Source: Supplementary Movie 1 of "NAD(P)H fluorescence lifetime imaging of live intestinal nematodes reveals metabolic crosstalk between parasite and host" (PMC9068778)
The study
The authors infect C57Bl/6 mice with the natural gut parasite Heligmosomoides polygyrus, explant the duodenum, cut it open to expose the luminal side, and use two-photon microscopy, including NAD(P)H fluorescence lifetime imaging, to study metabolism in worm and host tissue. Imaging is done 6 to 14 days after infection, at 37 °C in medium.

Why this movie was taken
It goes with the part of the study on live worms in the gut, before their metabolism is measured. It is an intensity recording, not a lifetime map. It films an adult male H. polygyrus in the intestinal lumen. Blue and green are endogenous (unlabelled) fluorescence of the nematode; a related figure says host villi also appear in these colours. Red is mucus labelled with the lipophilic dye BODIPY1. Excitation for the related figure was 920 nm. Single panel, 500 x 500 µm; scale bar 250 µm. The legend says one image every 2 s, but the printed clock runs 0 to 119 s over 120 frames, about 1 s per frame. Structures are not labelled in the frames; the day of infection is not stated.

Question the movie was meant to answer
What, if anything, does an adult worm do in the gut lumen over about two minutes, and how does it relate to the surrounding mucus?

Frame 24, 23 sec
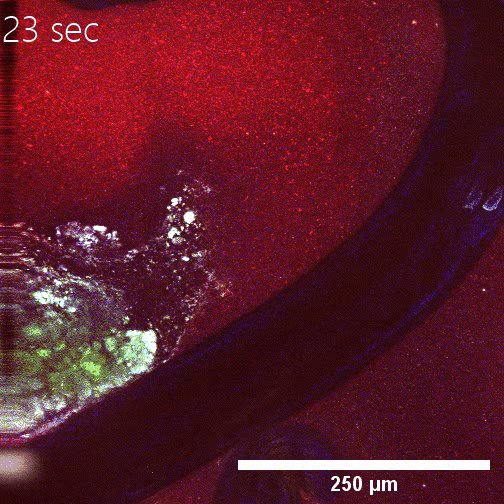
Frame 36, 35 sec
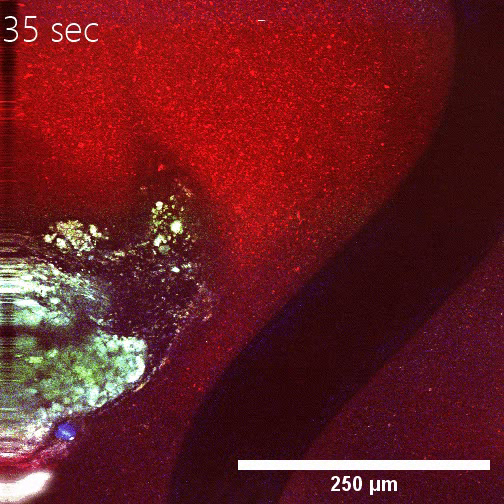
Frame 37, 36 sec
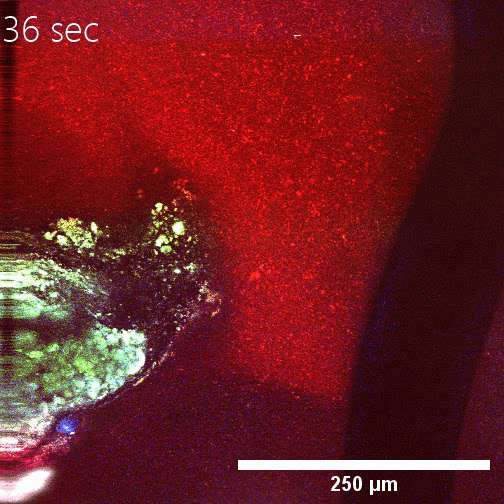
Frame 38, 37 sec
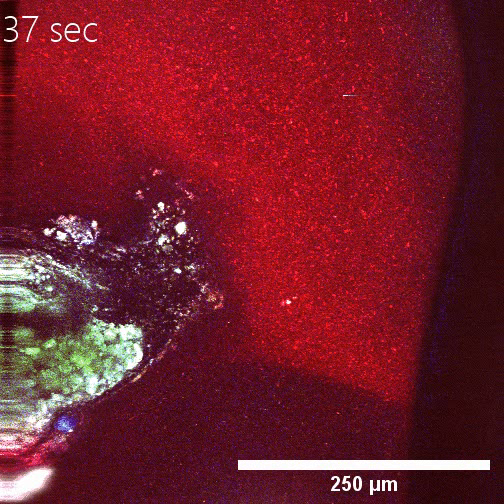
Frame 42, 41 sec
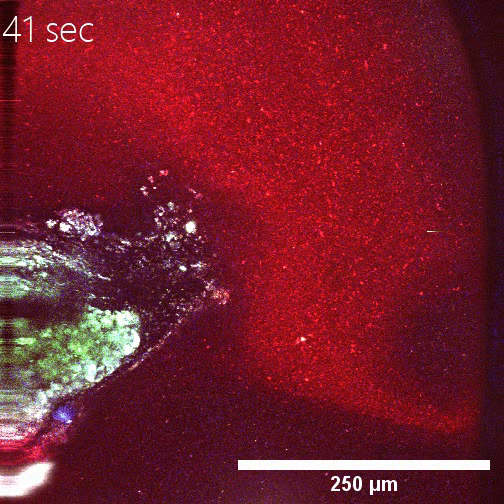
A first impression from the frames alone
Slow bowing against the tissue ends in an abrupt release, like a loaded snap. Seen: the worm bows by only tens of µm over several seconds while its flank stays against the mass. The flank comes clear at about 34 s, starting at its lower end, then swings about 150 µm in one second while the far end of the arc acts as a hinge. Established: this species rests coiled and stretches actively against that coil. Inference: the slow phase may store force that is released when contact, mucus adhesion or a bending instability gives way. A nematode could use this to push off villi. A simple fast muscle burst or a pull from the unseen body could look the same.

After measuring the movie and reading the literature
Worm's fast swing off tissue starts elsewhere first
In one filmed event a gut worm lying against host tissue swings away by tens to over 100 µm per frame, but distant parts of its body are already moving several frames before it comes clear, so a spring-like release is not shown, and its cause could not be tested.

The tests that would decide this finding, force or muscle activity, a paralysed worm, the whole body, finer time, cannot be run on this movie. What follows concerns one worm and one event, with one partly similar event in Movie 2.

A stretch of adult male Heligmosomoides lies along host tissue and then swings away. The swing is real. The lower flank clears at frames 34-36; the median flank step reaches about 50 µm per frame and the lowest rows about 160. Whether a frame lasts one or two seconds is unsettled.

The first reader saw a loaded spring. The bend does rise by about 15° and then collapses. But the upper arc, far from the contact, had already reversed and moved 25 µm, and the middle flank had moved 33 µm back toward the tissue, before the swing. The stretch also ends nearly straight, whereas this species rests coiled and is inferred to stretch actively against that tension. Of two contact endings in Movie 1, one is abrupt; the other, after a deeper press, is slow. Of three fast episodes, one is a contact ending. The tissue moves about 20 µm when no worm touches it in this plane, so unseen forces act.

Some measurements go the other way. The release and a sweep through open mucus have equal median steps, but the fastest rows of the release move about 2.5 times farther. The distant arc led in one of the two large swings, not in both. The tissue tip rebounds by about 8 µm after release. These leave room for something at the contact, such as sticking, that delays the lower end and then lets go.

Movie 2 supports that weaker idea in one event. A tail-end process touches tissue, the tissue is drawn about 11 µm in each direction, and when contact ends it returns in one direction but not the other; it then stays still for the rest of the movie. This shows strain in tissue, not in the worm, and adhesion itself was not measured.

The source paper prints the swing in Fig. 4a as motility, with panel times that appear exchanged. Figures 1 and 5 and Supplementary Figure 2 show no movement. The nearest paper, PMC11461085, already describes irregular stretching and coiling.

I put an active movement of a longer, hidden body at 0.6, contact that sticks and lets go at 0.22, and a spring in the worm at 0.1.

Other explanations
1. Sticking or drag at the contact delays an ongoing movement, then lets go (no spring in the body needed). About 0.22, raised. For: excess speed of the lower rows; small tissue displacement and partial tip rebound; Movie 2 event. Against: in Movie 1 most tissue movement after release is upward, away from the vacated space; 1 of 2 contacts ends slowly. No adhesion was measured.
2. Elastic loading of the worm, then snap (first reader). About 0.1. For: 15° rise in bend, rapid unbending, decaying steps, extra speed. Against: earlier movement elsewhere; unbending is away from the published rest coil; the deeper press did not snap (1 of 2). Not excluded: force was not measured.
3. Gut contraction or mucus flow. About 0.06. For: tissue moves without visible contact at frames 54-58. Against: tissue moves tens of px, the worm hundreds.
4. Artefact. About 0.02. Against: no cut and tissue markers move by different small amounts. Raster distortion and the unsettled frame interval affect speed values, not the change of place.

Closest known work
PMC11461085 (opened, passages and discussion), nearest. Same: species, irregular stretching and coiling, coiled rest posture, inferred active stretch, short attachments to printed villi, suggested adhesion to real villi. Differs: isolated worms, no host tissue, no account in the passages read of a contact that ends in a fast swing.
PMC9068778 (source; opened). Same: the same event, as snapshots. Differs: no measurement or mechanism.
PMC8329732 (opened): a jumping nematode, 1.9 m/s, about ten thousand times faster; a different regime.
What is left as new: only the order of movement and the tissue displacement in single events.

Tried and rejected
A fixed threshold mask was incomplete; edges and kymographs replaced it. The first normal-step measure could be biased by unequal flank range, so it was repeated on rows shared by both frames; this showed the larger extremes of the release, which my first version had discounted. The first tip-marker track was on the wrong spot and was redone. Movie 2 tail tracking is unreliable after frame 64; tissue movement was rechecked by direct matching, scores 0.76-0.99. The noise estimate (median 1 px, 95th percentile 9 px per frame) includes some real slow movement. My first version said ten searches and gave a garbled marker coordinate; both are corrected.

